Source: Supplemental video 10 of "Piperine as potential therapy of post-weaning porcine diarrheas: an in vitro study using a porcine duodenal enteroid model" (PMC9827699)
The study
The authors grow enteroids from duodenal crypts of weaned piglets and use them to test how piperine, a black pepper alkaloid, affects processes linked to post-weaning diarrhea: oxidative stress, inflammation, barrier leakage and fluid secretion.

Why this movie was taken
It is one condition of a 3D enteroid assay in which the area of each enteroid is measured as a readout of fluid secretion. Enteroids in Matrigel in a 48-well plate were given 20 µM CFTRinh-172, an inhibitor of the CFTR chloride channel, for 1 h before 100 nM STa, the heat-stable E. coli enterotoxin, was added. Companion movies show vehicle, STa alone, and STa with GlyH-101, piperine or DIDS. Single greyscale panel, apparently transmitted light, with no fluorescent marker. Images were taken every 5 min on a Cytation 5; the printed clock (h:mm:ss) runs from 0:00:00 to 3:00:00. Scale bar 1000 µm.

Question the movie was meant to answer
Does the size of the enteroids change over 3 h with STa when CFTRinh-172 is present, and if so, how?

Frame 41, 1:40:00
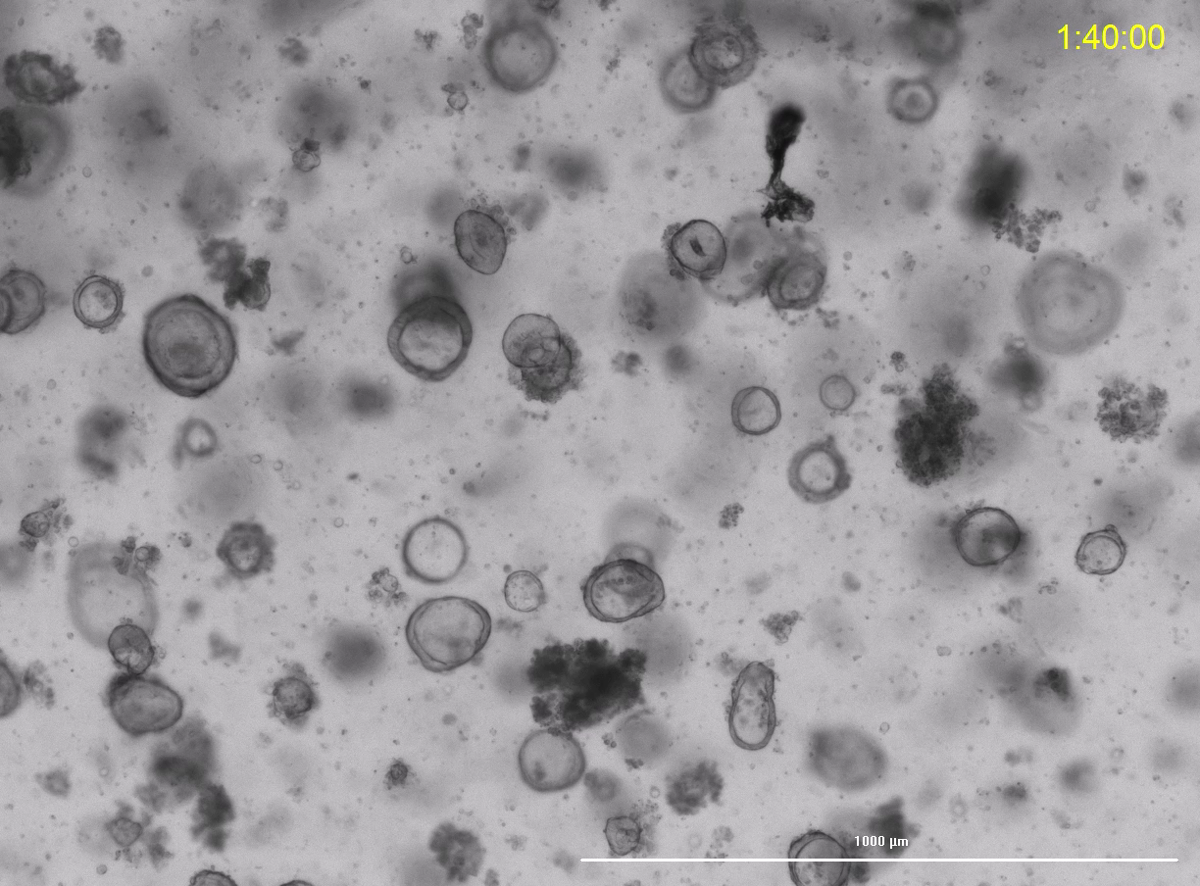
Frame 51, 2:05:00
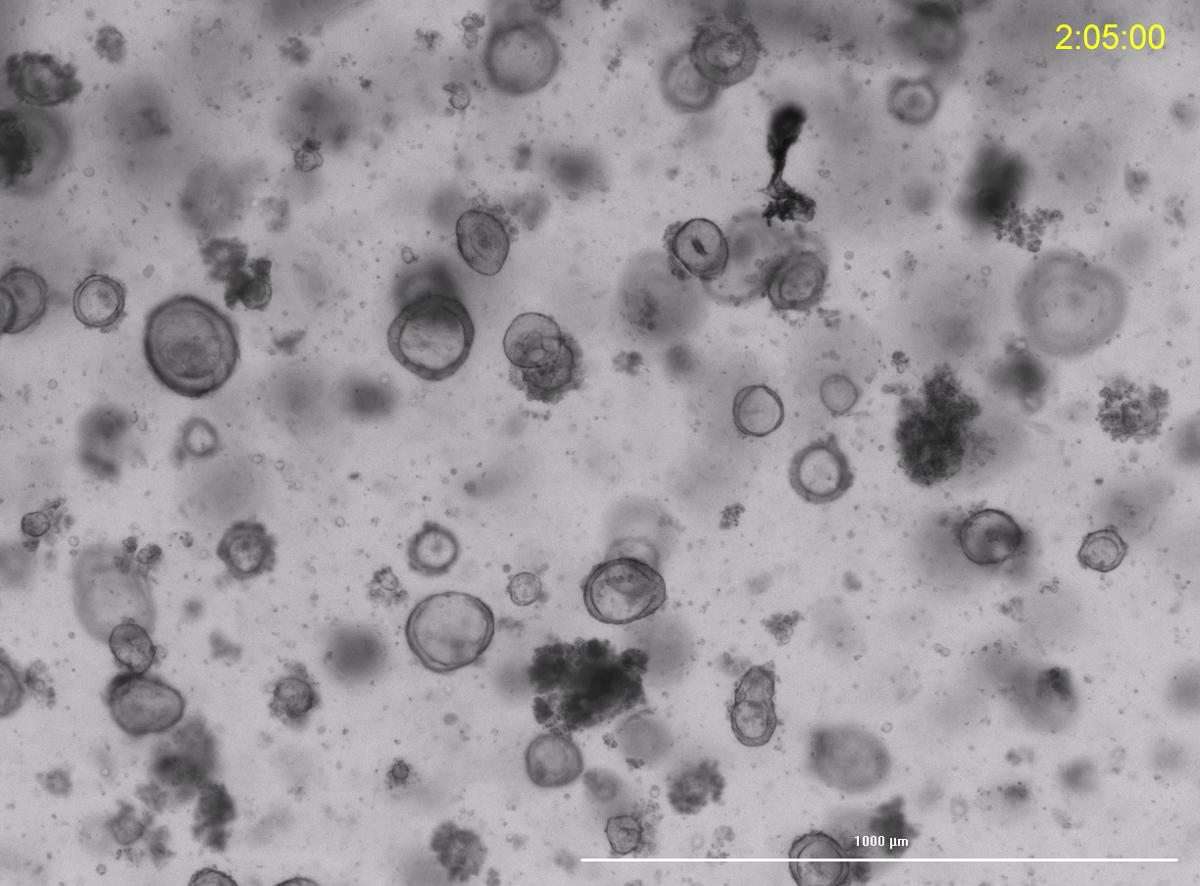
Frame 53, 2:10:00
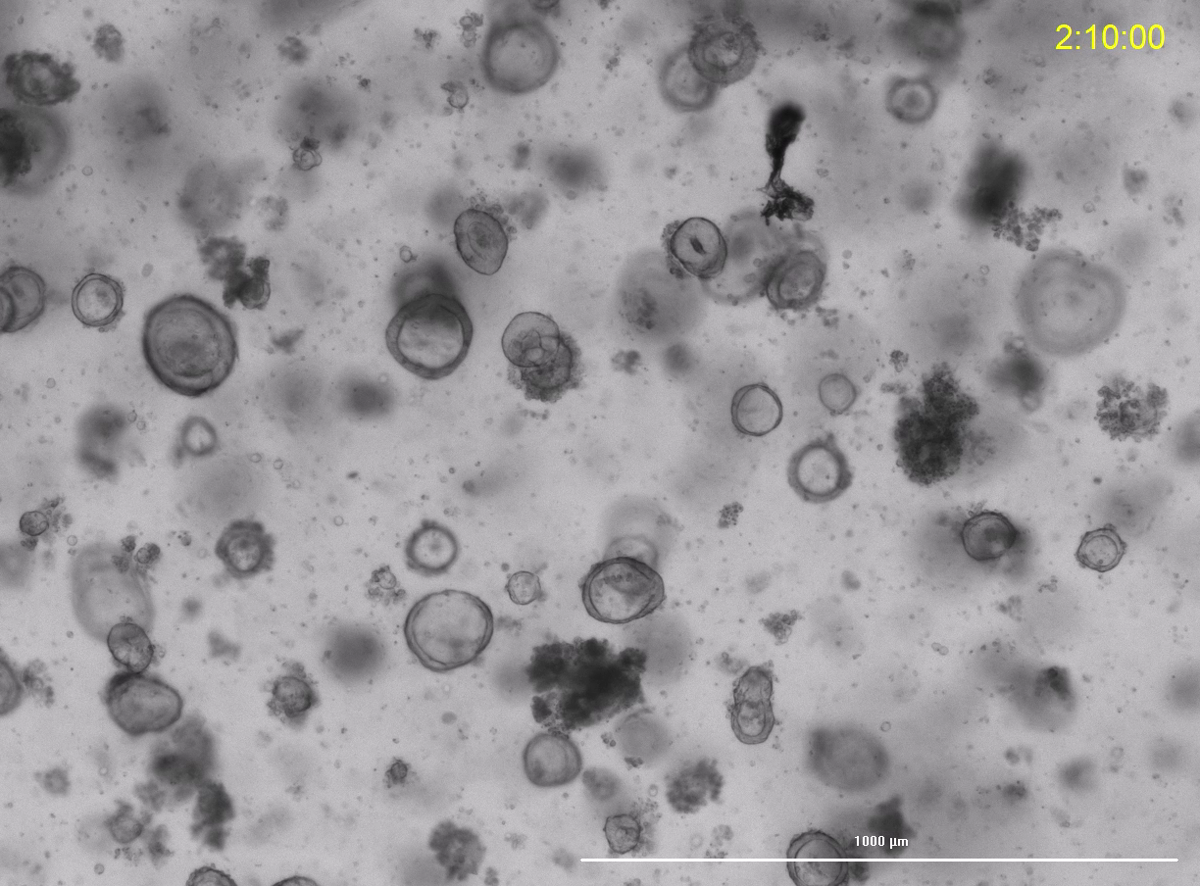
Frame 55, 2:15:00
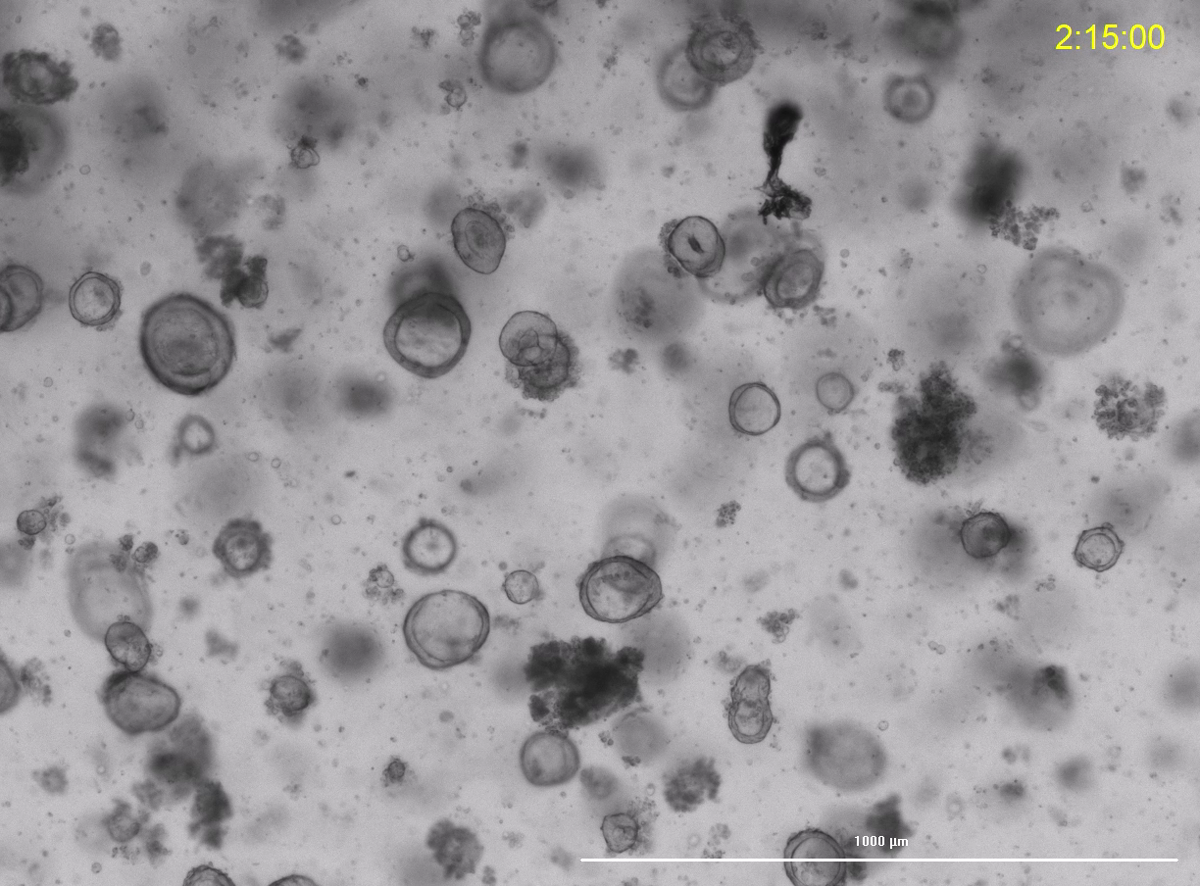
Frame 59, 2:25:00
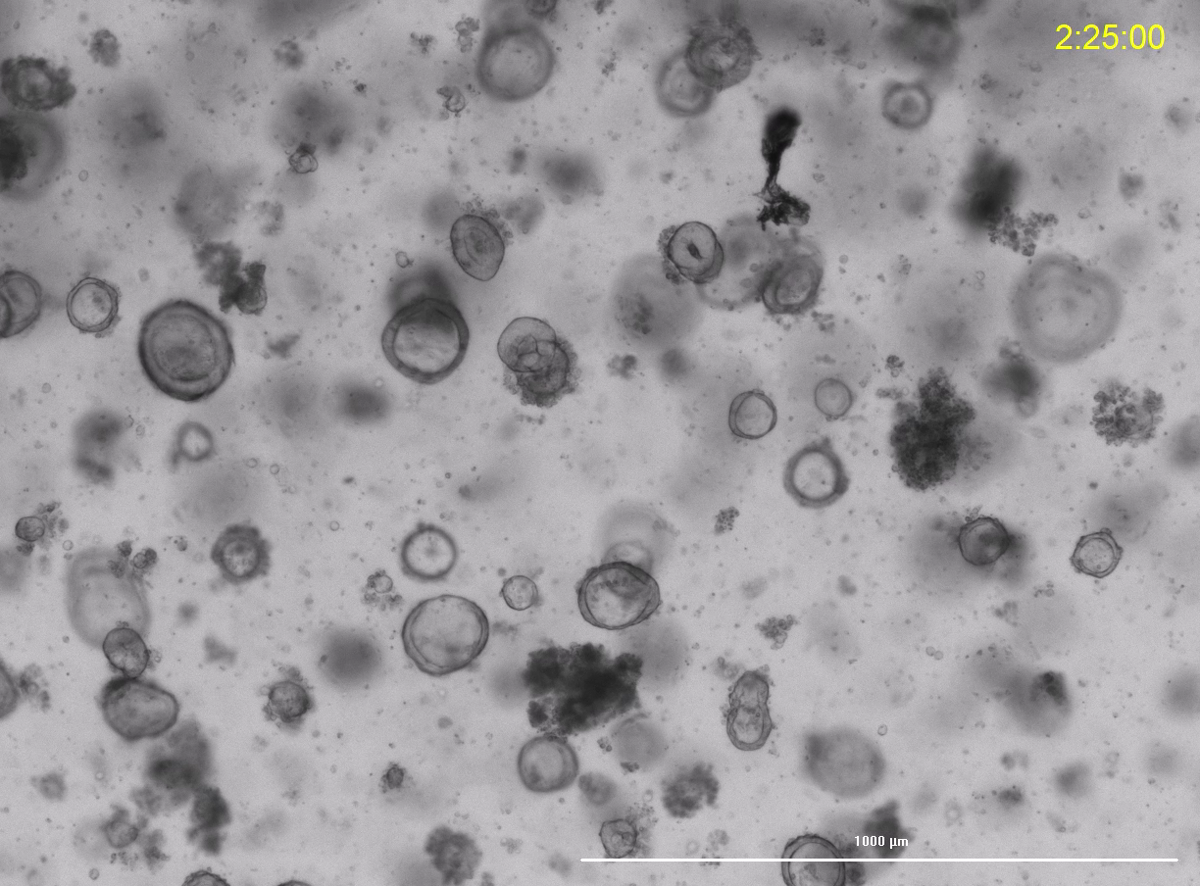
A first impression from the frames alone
After losing about a quarter of its width, the ring-shaped cyst refills at almost the same wall speed as before, with hardly any lag. Seen, using the notes' measurements: the cyst widened about 7% from 1:20 to 1:40, peaked at 1:50, fell to about three quarters of peak width by 2:00, was already rising at 2:05, and regained about a quarter of its width by 3:00. In units of peak diameter, both phases run at about 1.6% per 5 min. For a sphere, radial speed equals net fluid volume gained per unit wall area. Inference: net flux per area looks similar in the stretched and slack states, so in this cyst filling seems limited by ion transport rather than by lumenal pressure. This conflicts with the summary's idea that tension holds back full cysts, at least here. Near-immediate refilling also implies that any leak closed within about 5 min and that the secretory drive survived it.

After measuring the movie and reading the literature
Gut cysts that deflate soon refill about as fast
A toxin-swollen pig gut cyst that suddenly lost a quarter of its width began refilling within minutes at about its earlier pace, and all five cysts seen to deflate in that well kept filling after the intact ones had almost stopped.

The ring-shaped cyst does what the first reader saw. With frames registered and its outline traced at all 37 time points, it widened to 68.6 px at 1:50, fell to 50.7 px over the next two images, was growing again at 2:05 and reached 63.6 px at 3:00. Averaged over the hour of refilling, it widened at 1.59% of peak per 5 min, the same as before the fall.

The average hides a change of pace, from 2.0 down to 1.2% per 5 min, and the lumen edge refills nearly twice as fast at first. Volume gained per time is steadier: 0.86 to 1.10 of the earlier rate in the first half hour, by three different edges. Cell number cannot change much in minutes, so this is a better guide to work per cell than the first reader's flux per wall area.

How general is it? Five of 19 tracked cysts in this well deflate and refill, but only two of the five refill within 25% of their earlier speed, and two show no growth in the first 5 min. In the two forskolin movies, 34 of 40 tracked cysts had falls. Across 40 clean events in 23 cysts the median ratio is 0.99 (0.93-1.06), yet only 21 lie within 0.8-1.25. Similar speed is thus typical on average, not a rule for each cyst. No real fall was found in STa alone (0 of 15) or vehicle (0 of 14).

The inference that pressure does not limit filling fares worse. In the last half hour all five deflated cysts were still growing at 0.64 to 1.20% per 5 min, while all 11 growing intact cysts were at 0.25% or less. Deflating cysts had been faster growers from early on, so selection contributes, but seven intact cysts with comparable speed at 60-100 min also stopped. In 30 of 40 forskolin events growth was slower just before the fall, though a burst within that interval would look the same. A brake that depends on fullness fits better for most cysts here; the focal cyst, which did not clearly slow before its fall, is an exception. Pressure, breach and resealing were not measured, and the leak may have lasted up to about 10 min.

The source paper reports only area at 3 h. Reversible bursting of porcine duodenal enteroids is already in print, as are burst-and-heal cycles elsewhere; one key intestinal organoid paper could not be opened. What is left as new is the measured rate comparison: a modest new case of known behaviour.

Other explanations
1. FULLNESS BRAKE (back-pressure, tension or a stretch-gated leak), about 60% likely to contribute. For: 5 of 5 deflated vs 0 of 11 growing intact cysts above 0.25 %max/5 min at 150-180 min; early lumen-diameter speed nearly doubles; 30 of 40 forskolin events slow in the last interval. Against: no clear slowing before the focal burst; volume rate not raised after it.

2. SELECTION: cysts that burst are simply the strongest pumps, about 40% likely to contribute. For: tested, and the later-deflating cysts were already faster at 25-100 min (p=0.009 vs growing intact). Against: at 60-100 min the difference is not significant (p=0.22), and the 7 speed-matched intact cysts all stopped; cyst 12 had stalled and then resumed.

3. WALL RECOIL OR BLUR in early refill, about 20%. For: apparent wall volume falls from 76 to 53 thousand px3 across the collapse, so diameters from different edges disagree.

4. ACTIVE CONTRACTION WITHOUT A BREACH, about 15%. Not testable at 5 min without a tracer.

5. DRIFT, FOCUS OR TRACKING ARTEFACT for the focal cyst, under 3%. Outline checked in every frame. For forskolin events one event per cyst was viewed (23 cysts): most outlines follow the wall, a few are imperfect (overlap with the scale bar or a neighbour), which adds scatter.

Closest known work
NEAREST: PMC8235647 (passages opened), porcine enteroids and enterotoxins, Vet Res 2021. SAME: spheroids in a swelling assay burst, and "the rupture of the epithelial layer is reversible as enteroids swell again at later time points"; Additional file 2 is titled "Porcine duodenal spheroid retains the ability to swell after bursting". It notes bursting in mouse and human enteroids. DIFFERS: guanylin stimulus for the burst shown; no before/after speed comparison in the passages read.

PMC7903752 (passages opened), pancreas organoids: sudden collapse and re-expansion, slopes extracted, model of continuous secretion with rupture at a threshold. No before/after rate test in the passages read; hours to days.

PMC8664257 (passages opened), Hydra spheroids: rupture-deflation cycles with measured inflation slopes; osmotic drive.

PMC13571819 (passages opened), lumen review: burst-heal oscillator of Ruiz-Herrero 2017, lumen oscillations in intestinal organoids (Tallapragada 2021), and size set by feedback between pressure, permeability and tension.

PMC9050750 (abstract only): kidney epithelial pumping declines with pressure to a stall.

PMC8419000, given by the review as Tallapragada 2021, could not be opened; a rate comparison there is not excluded.

LEFT AS NEW: only the quantified refill-versus-prefill rate and the contrast with intact neighbours in the same well.

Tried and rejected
- Duplicate frames, drift and focus as causes of the focal event: rejected.
- Equal radial speed as the conserved quantity: depends on which edge is traced; volume rate is steadier.
- A first loose set of 81 forskolin events gave median ratios of 0.96 and 0.92 with a very wide spread (IQR 0.35-1.39) and no significant difference (p=0.62). Its fits mixed partial falls with growth, so I used 40 events with rising segments on both sides. That filter favours cysts that refill cleanly, and the choice was made after seeing the first result.
- Lag in forskolin movies: not testable, because the trough is defined as the minimum and the next step is always positive.
- Pure selection as the reason deflated cysts keep growing: weakened, not excluded.
- Two vehicle falls: tracking errors.
- STa alone is no clean control for the late stall: its cysts grew at a median 0.25 at 60-100 min and 0.16 at 150-180 min, with no such sharp stop.

